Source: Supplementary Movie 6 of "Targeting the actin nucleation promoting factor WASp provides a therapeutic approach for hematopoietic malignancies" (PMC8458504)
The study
WASp is an actin regulator found only in blood-lineage cells. The authors used a computer screen to pick a small molecule, SMC #13, meant to bind WASp, and test what it does to malignant and healthy blood cells, including their movement.

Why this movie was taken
It is one of a set of four on peripheral blood mononuclear cells (PBMCs) from healthy donors, unstimulated or activated with PMA and ionomycin, each with vehicle (DMSO) or SMC #13. This one shows unstimulated PBMCs pretreated with 40 µM SMC #13 (24 h) and seeded on a coverslip coated with ICAM-1 and SDF-1α. Single panel, transmitted-light DIC, no fluorescent marker. Coloured lines are tracks drawn by automatic tracking software (TrackMate), one per tracked cell; the meaning of the colours is not stated. One image every 5 s for 20 min; printed clock 00:00 to 20:00 (min:s). Scale bar 20 µm.

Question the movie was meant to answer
How do unstimulated healthy blood cells treated with SMC #13 move on this surface, and how far do they travel, for comparison with vehicle-treated cells?

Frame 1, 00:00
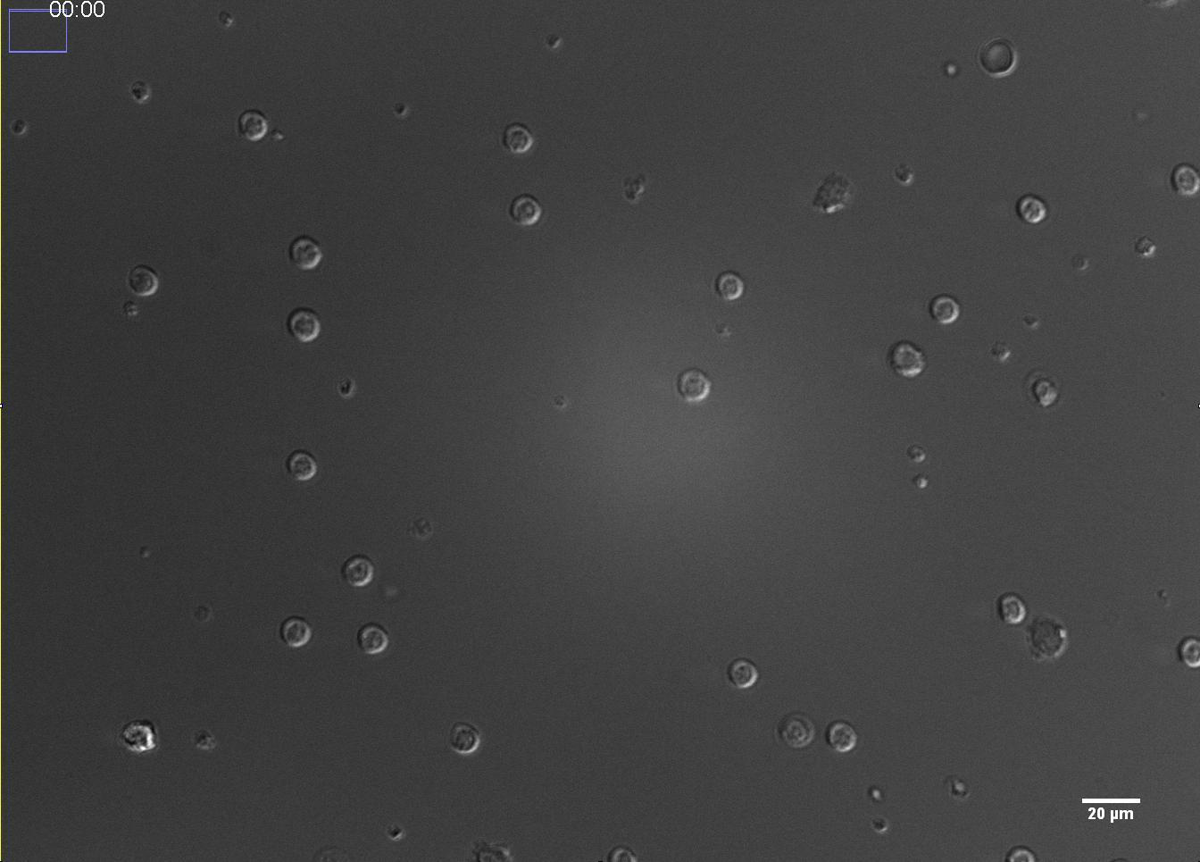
These are resting blood mononuclear cells, mainly lymphocytes with some monocytes, on a surface that offers both a foothold and a cue to move. In other work, SDF-1α signals through CXCR4 to polarise lymphocytes and activate the integrin LFA-1, which grips ICAM-1. Branched actin, built by Arp2/3, pushes out the front while myosin contracts the rear. WASp, once opened by Cdc42, is one activator of Arp2/3 in blood cells, alongside the WAVE complex, which largely drives lamellipodia. The test is whether healthy cells can still polarise and crawl after 24 h with SMC #13. SDF-1α is coated over the surface, so no imposed direction is expected.

At the start, most cells are compact, well separated spheres roughly 10 µm across with smooth outlines, probably small lymphocytes; the close-up shows no clear leading lamella or trailing uropod. A few larger, rough-edged, granular cells look flattened on the coating and are probably monocytes, though damaged cells could look similar without markers. The bodies of only a few micrometres are probably platelets or cell fragments. Roundness here may mean resting, recently settled or inhibited cells; one frame cannot separate these, or tell firm adhesion from mere resting on the glass. No tracks have accumulated yet.

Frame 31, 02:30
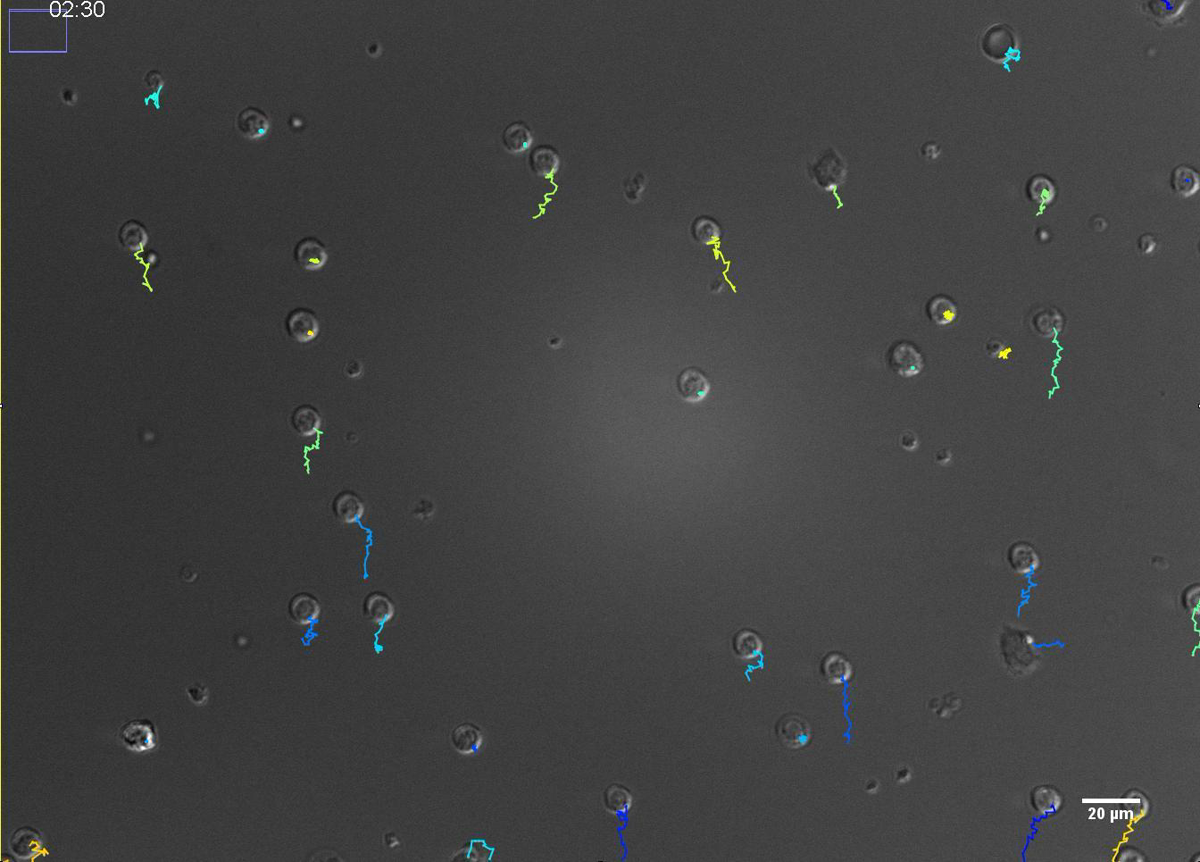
The lymphocytes divide into two groups: some hold their place, while many others shift about 7–22 µm in nearly the same direction and stay round, with no clear leading lamella or uropod. This looks mostly like passive drift of weakly held cells, probably in a slow current. The platelet-sized bodies shift the same way, and because neighbouring cells stay fixed, stage drift is ruled out. In other work, T cells that crawl on ICAM-1 with SDF-1α under flow head upstream, whereas some other leukocytes go downstream (PMC10651737), so shared direction alone cannot prove drift. The earlier expectation of no imposed direction needs revising, since long tracks here need not mean motility.

The drifting cells advance unevenly, which suggests that brief bonds, perhaps LFA-1 on ICAM-1, catch and release. The fixed cells presumably grip more firmly, but do not visibly spread.

Three large granular cells, probably monocytes, behave differently. One moves about 9 µm across the common direction with a compact, sharply contrasted knob at its trailing edge, as a polarised crawler would. A second elongates and advances about 8 µm downstream, again trailing such a knob. A third, at the field edge, reshapes and turns back out of view. Whether SMC #13 contributes to the lymphocytes' weak hold cannot be judged without the vehicle movie.

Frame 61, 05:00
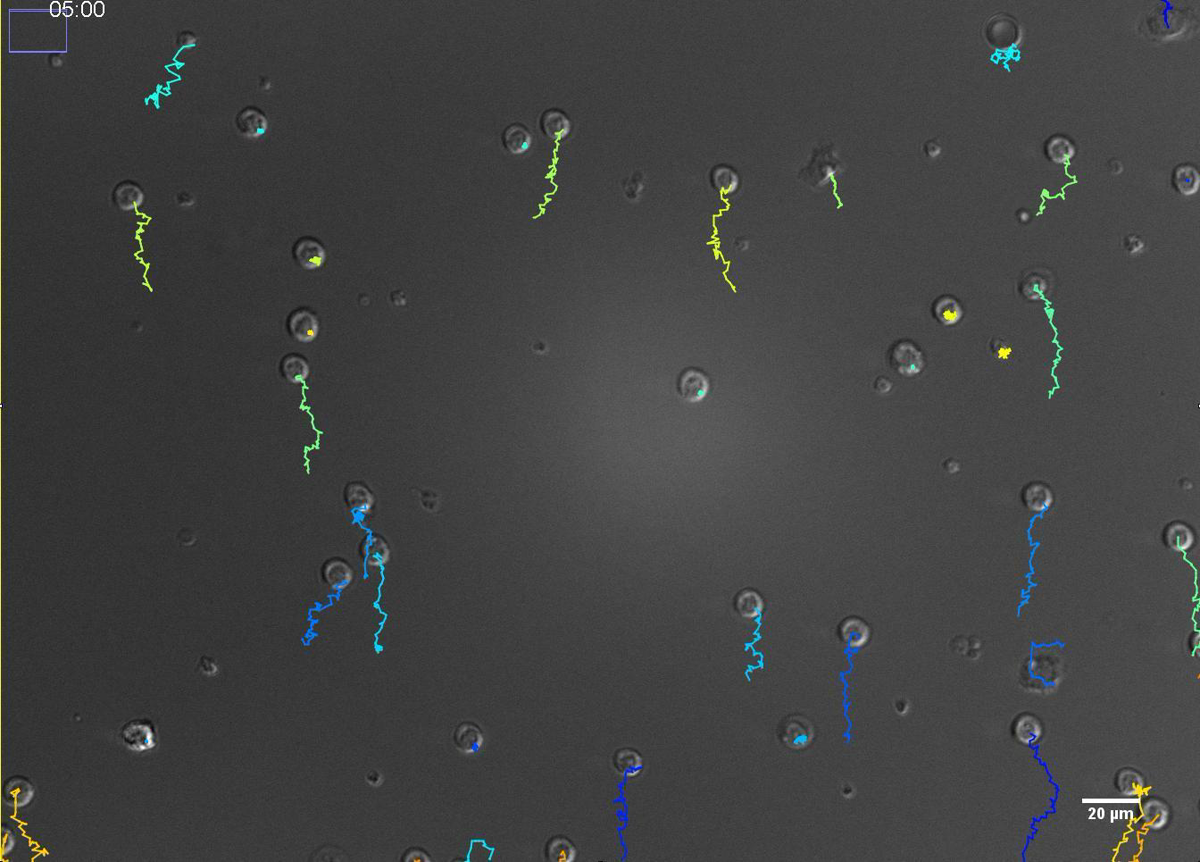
Two behaviours now separate more clearly: lymphocytes carried by the current, and one large granular cell moving under its own power. That cell, probably a monocyte, turns back and travels about 10 µm obliquely upstream, partly across the drift, quickly at first and then slowing, while its ragged outline flattens. A current cannot push it that way, so this strengthens the case for actin-driven crawling with integrin grip. The sharp corners of its track probably come partly from the software catching different parts of the cell. The second granular cell now mostly reshapes in place.

Most drifting lymphocytes gain another 11–24 µm, still round, and some platelet-sized bodies go with them. This speed overlaps lymphocyte crawling, so shape and shared direction are the better evidence. One earlier drifter nearly stops between about 03:00 and 04:30 while two others close in behind it, as expected if new bonds, perhaps LFA-1 on ICAM-1, have caught it. From about 04:50 that cell stops being round: it starts to elongate, with a small, sharply contrasted knob on its upstream side. This could be a bond stretching the membrane as the current pulls, or the beginning of polarisation. The firmly held cells remain in place without visible spreading.

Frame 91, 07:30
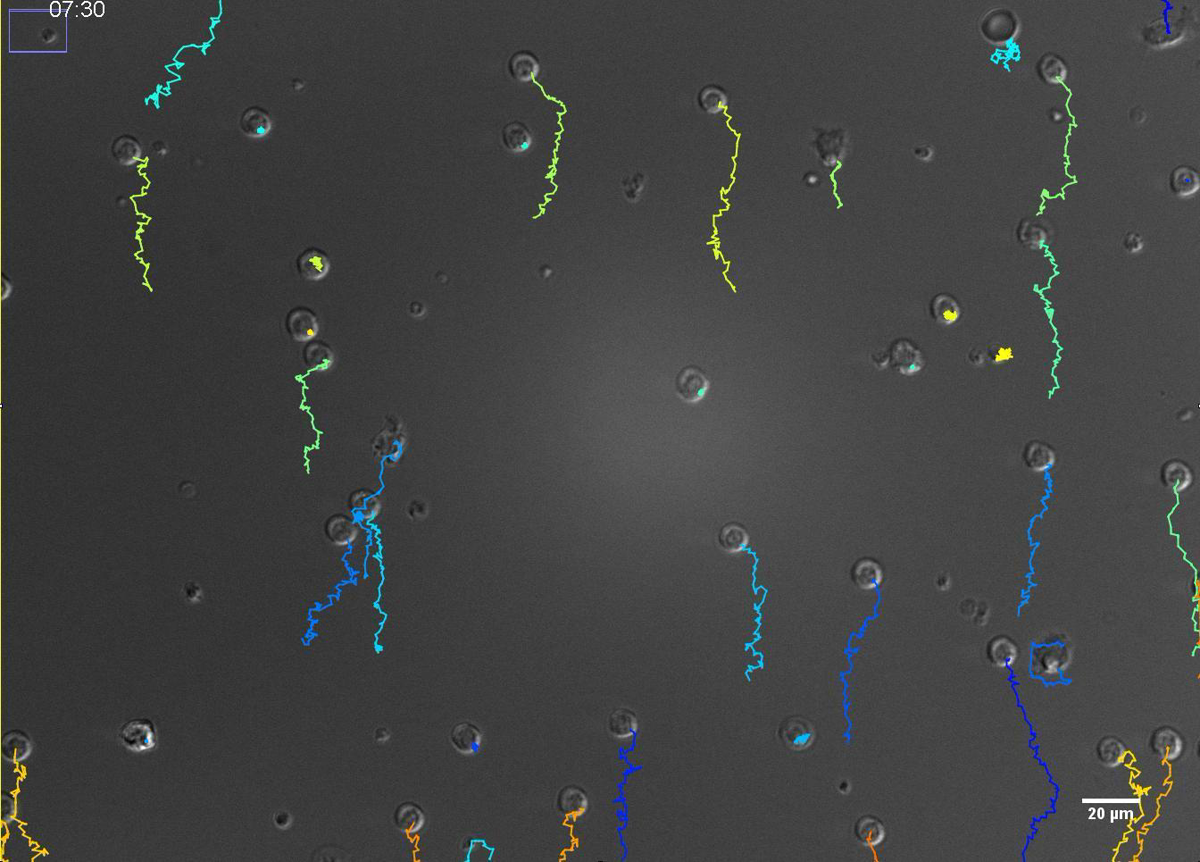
The current still carries most lymphocytes, which gain about 10–29 µm while staying round, with platelet-sized bodies moving the same way. One drifter shows how passive this is: on reaching a firmly held neighbour it shifts sideways along it, then from about 06:00 almost stops, as if obstructed, though adhesion at the contact could add to this.

The drifter that had nearly stopped changes state. It becomes pear-shaped, with a drawn-out tip pointing upstream, until about 06:00. It then comes free, and rounded lumps appear on its surface and keep changing as it travels about 22 µm downstream in all. These are best read as membrane blebs, pushed out where actomyosin pressure lifts the membrane from its cortex. Sustained blebbing is typical of apoptosis, but activation or injury can also cause it, and no marker decides. The pear shape may have been a brief uropod or a tether stretched by flow.

The first granular cell, probably a monocyte, broadens into a flat, faint sheet, then draws its centre into a compact, sharply contrasted mass, consistent with actomyosin retraction. The second edges about 7 µm downstream with its knob trailing. One held cell shifts about 4 µm against the current, so it may be weakly motile; most other held cells stay put and unpolarised.

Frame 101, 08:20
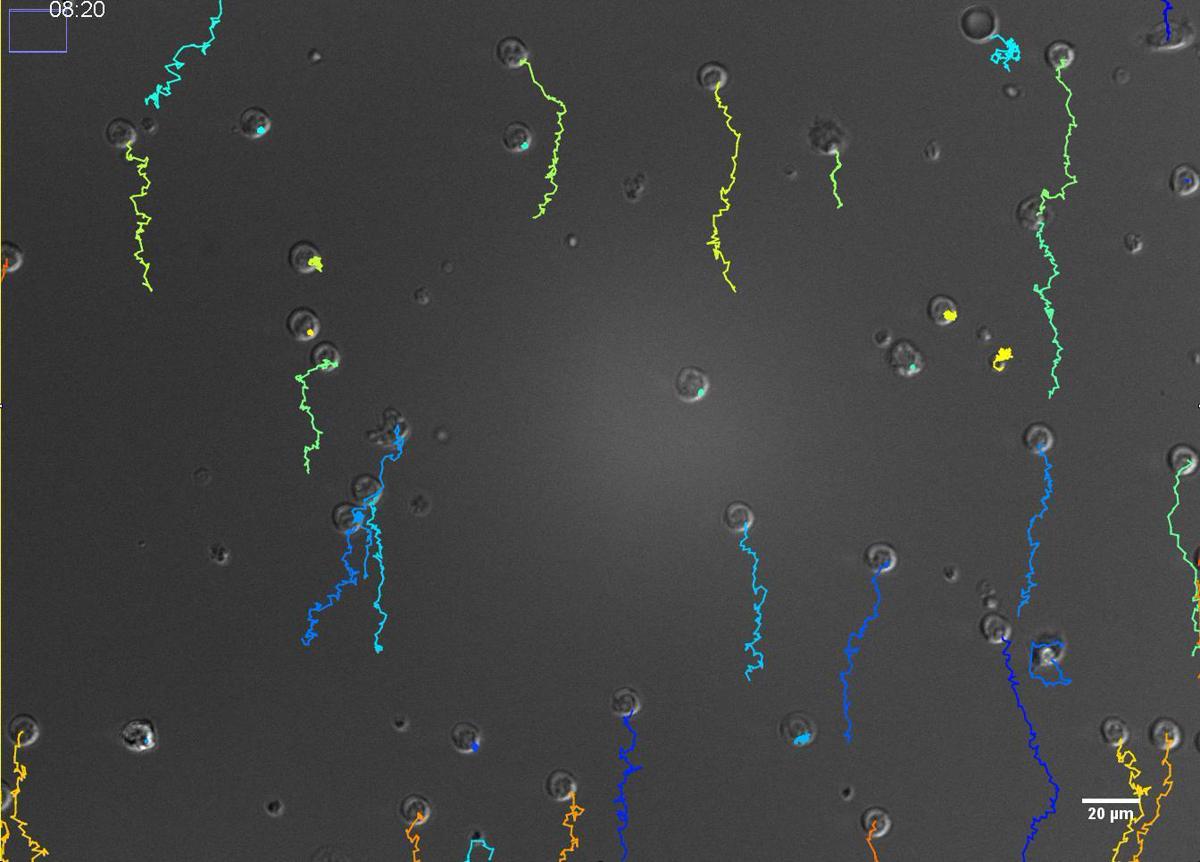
The current still carries most lymphocytes, which advance roughly 4–9 µm in 50 s while staying round. They do not pause together: one drifter takes nearly all its travel in the first half and then almost stops, while others continue. A pulsing current should slow all of them, so this strengthens the case for local catching and releasing, probably by LFA-1 on ICAM-1. Some platelet-sized bodies cover about 12–16 µm, outpacing the lymphocytes, as expected if they are less tethered or ride higher in the flow.

The obstructed lymphocyte shifts another 3 µm sideways around its held neighbour, which supports simple blocking over firm contact adhesion.

The large granular cell, probably a monocyte, now stays put. Its centre becomes more compact and sharply contrasted within a thin, flat margin, consistent with continued cytoskeletal remodelling without net crawling. Most other held cells remain rounded, with no clear uropod, so any SMC #13 effect still needs the vehicle comparison.

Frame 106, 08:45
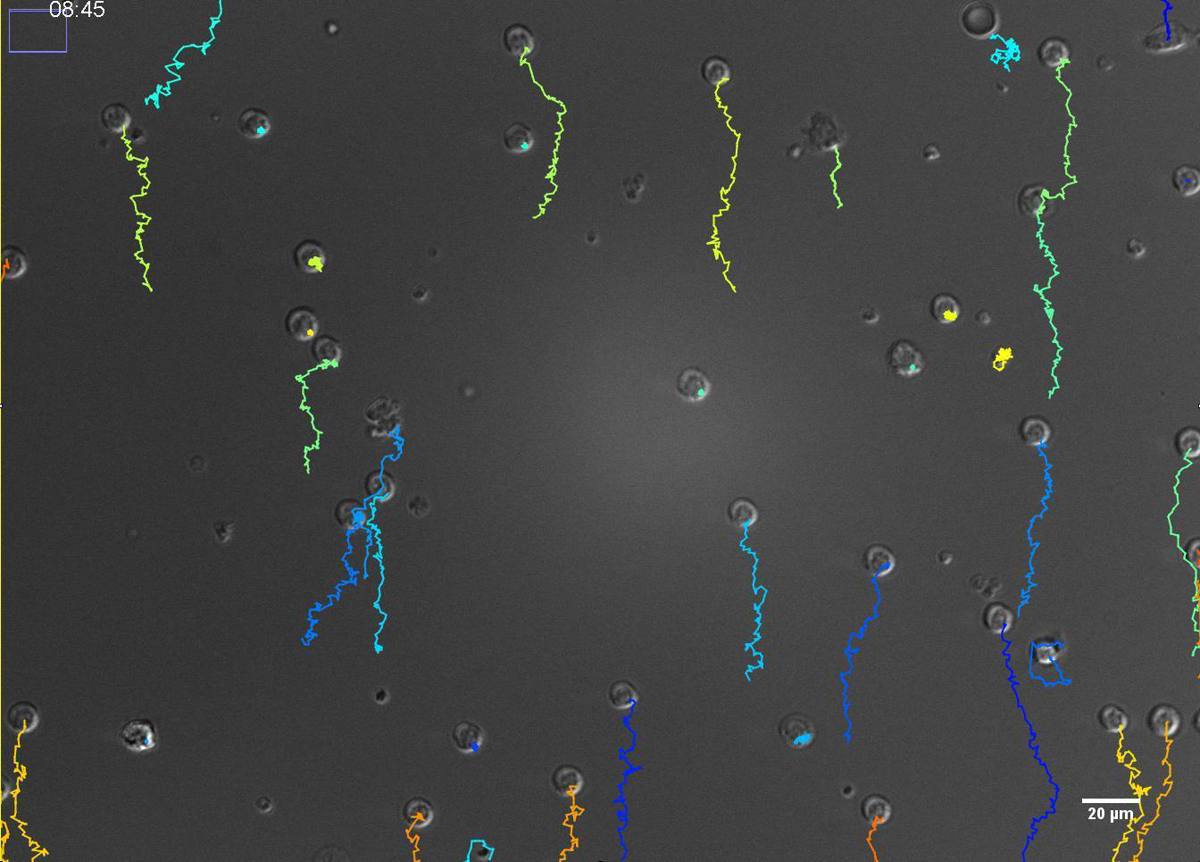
The current keeps carrying most lymphocytes, still round, about 2–6 µm in 25 s, while platelet-sized bodies cover up to about 11 µm. A pair of these small bodies turns from lying along the drift to lying across it, the tumbling expected of passive particles.

One drifting lymphocyte stays put within the field's slight jitter, although a small body a short distance away moves about 6 µm. The flow around it has therefore not stopped, and the cell is probably held by local bonds such as LFA-1 on ICAM-1. Another lymphocyte slips about 3 µm, mostly sideways, away from a neighbour it was almost touching, so any adhesion between them was weak.

The irregular drifter continues to bleb: its lobes change place and size from one image to the next as it moves downstream. Such turnover means the cell's own cortex is still contracting, which attached platelets would not explain and which differs from a polarised crawler with one stable front. The first granular cell stays in place but keeps remodelling, drawing its thin margin in around an enlarging compact core.

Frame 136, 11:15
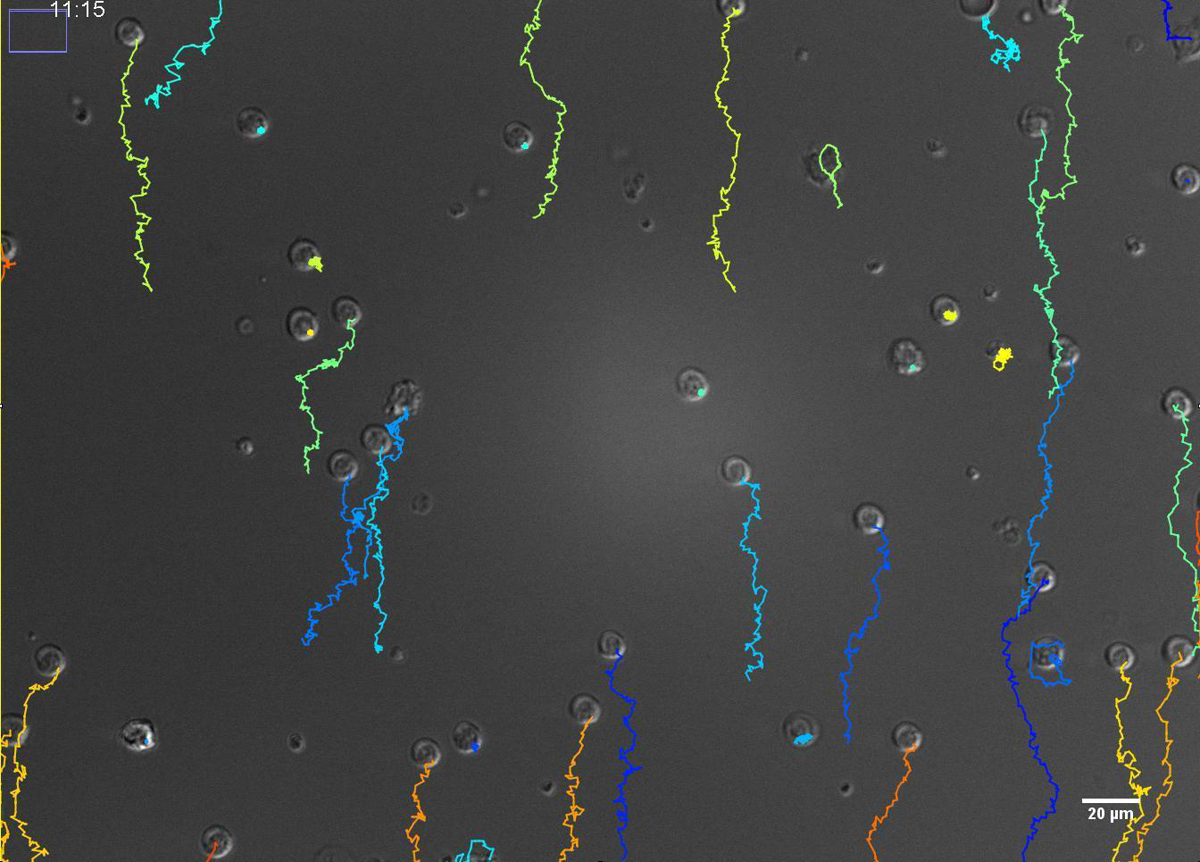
The two granular cells, probably monocytes, now do opposite things. The second turns back under its own power: after reaching its furthest downstream point near 08:50 it shifts about 5 µm sideways, then moves about 11 µm upstream, while its thick, dark body flattens into a faint sheet. The compact knob that had trailed it swings round to the side as it turns, as if the cell is setting a new front. The current cannot drive that reversal, so actin-driven spreading with integrin traction is the likely cause. The first loses its last flat margin and rounds into a compact ball by about 09:10, in place, then softens into a broader body, so it has probably given up most of its spread contact.

Most drifting lymphocytes gain about 14–31 µm, still round. The obstructed lymphocyte lingers beside its held neighbour until about 10:00, then slips past and gains roughly 14 µm, which favours blocking over lasting adhesion. One cluster of platelet-sized bodies travels about 20 µm, no faster than the lymphocytes, so small bodies do not always outpace them.

The irregular drifter advances slowly and goes on blebbing without settling or spreading, so a newly attached monocyte is an unlikely reading. The held lymphocytes neither spread nor polarise visibly.

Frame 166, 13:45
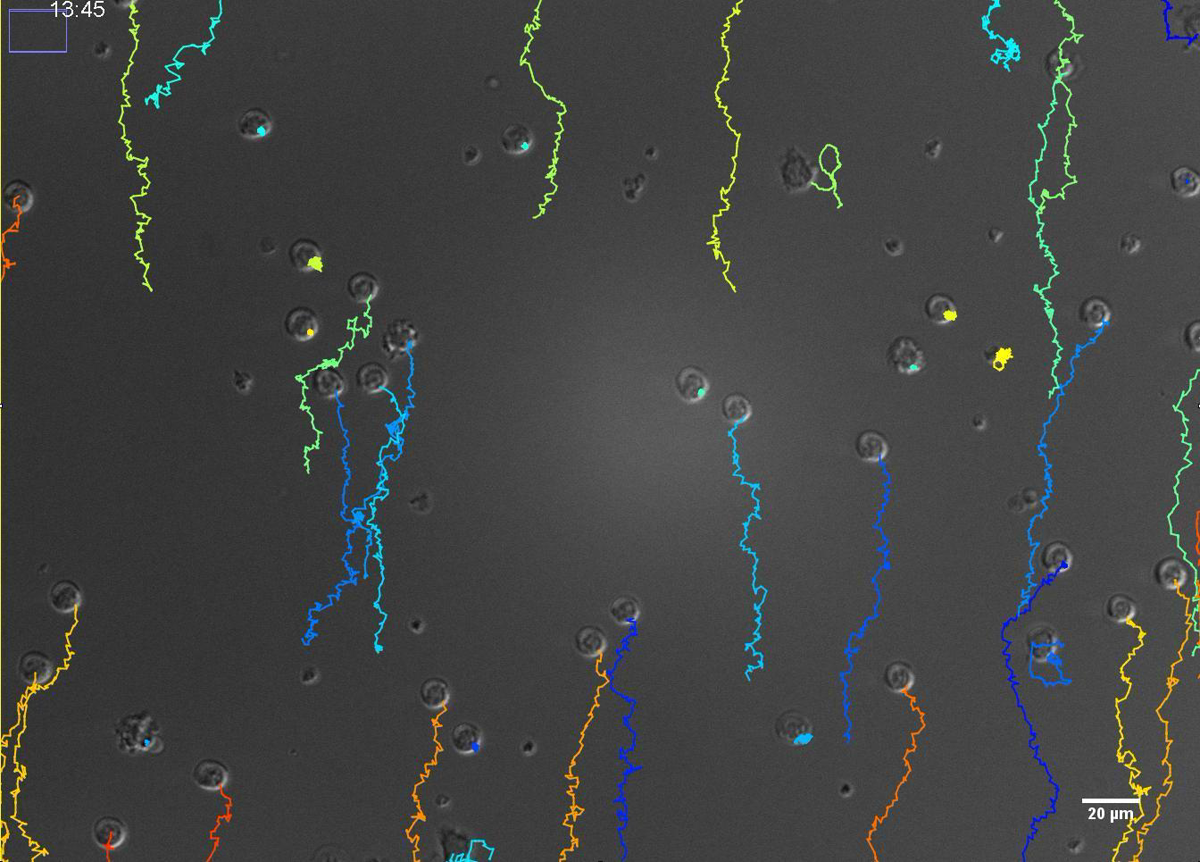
A ragged cell held near the lower left, compact and unchanged until 13:20, suddenly loses the integrity of its surface. A small bleb appears at 13:25. Within about 15 s the sharply contrasted body turns dark and rough and its outline broadens, and by 13:45 a smooth, clear bubble roughly 6 µm across has swollen from one side. A clear bubble growing from one spot fits membrane lifting off as fluid enters, the start of a lytic injury, better than spreading. Without a viability dye this remains an inference.

The second granular cell, probably a monocyte, keeps moving under its own power: its flattened body shifts about 8–10 µm sideways, across the current, then gathers into a thicker, darker, granular form. This fits spreading followed by retraction, presumably driven by actin and myosin while integrins hold the surface. The first granular cell shifts only about 4 µm downstream, which does not show crawling.

Most drifting lymphocytes advance another 16–29 µm, still round. One gains about 9 µm by 12:30, then stops while neighbouring platelet-sized bodies continue roughly 9 µm, again pointing to local capture, perhaps by LFA-1. The irregular drifter still blebs as it is carried along. Held lymphocytes remain unpolarised.

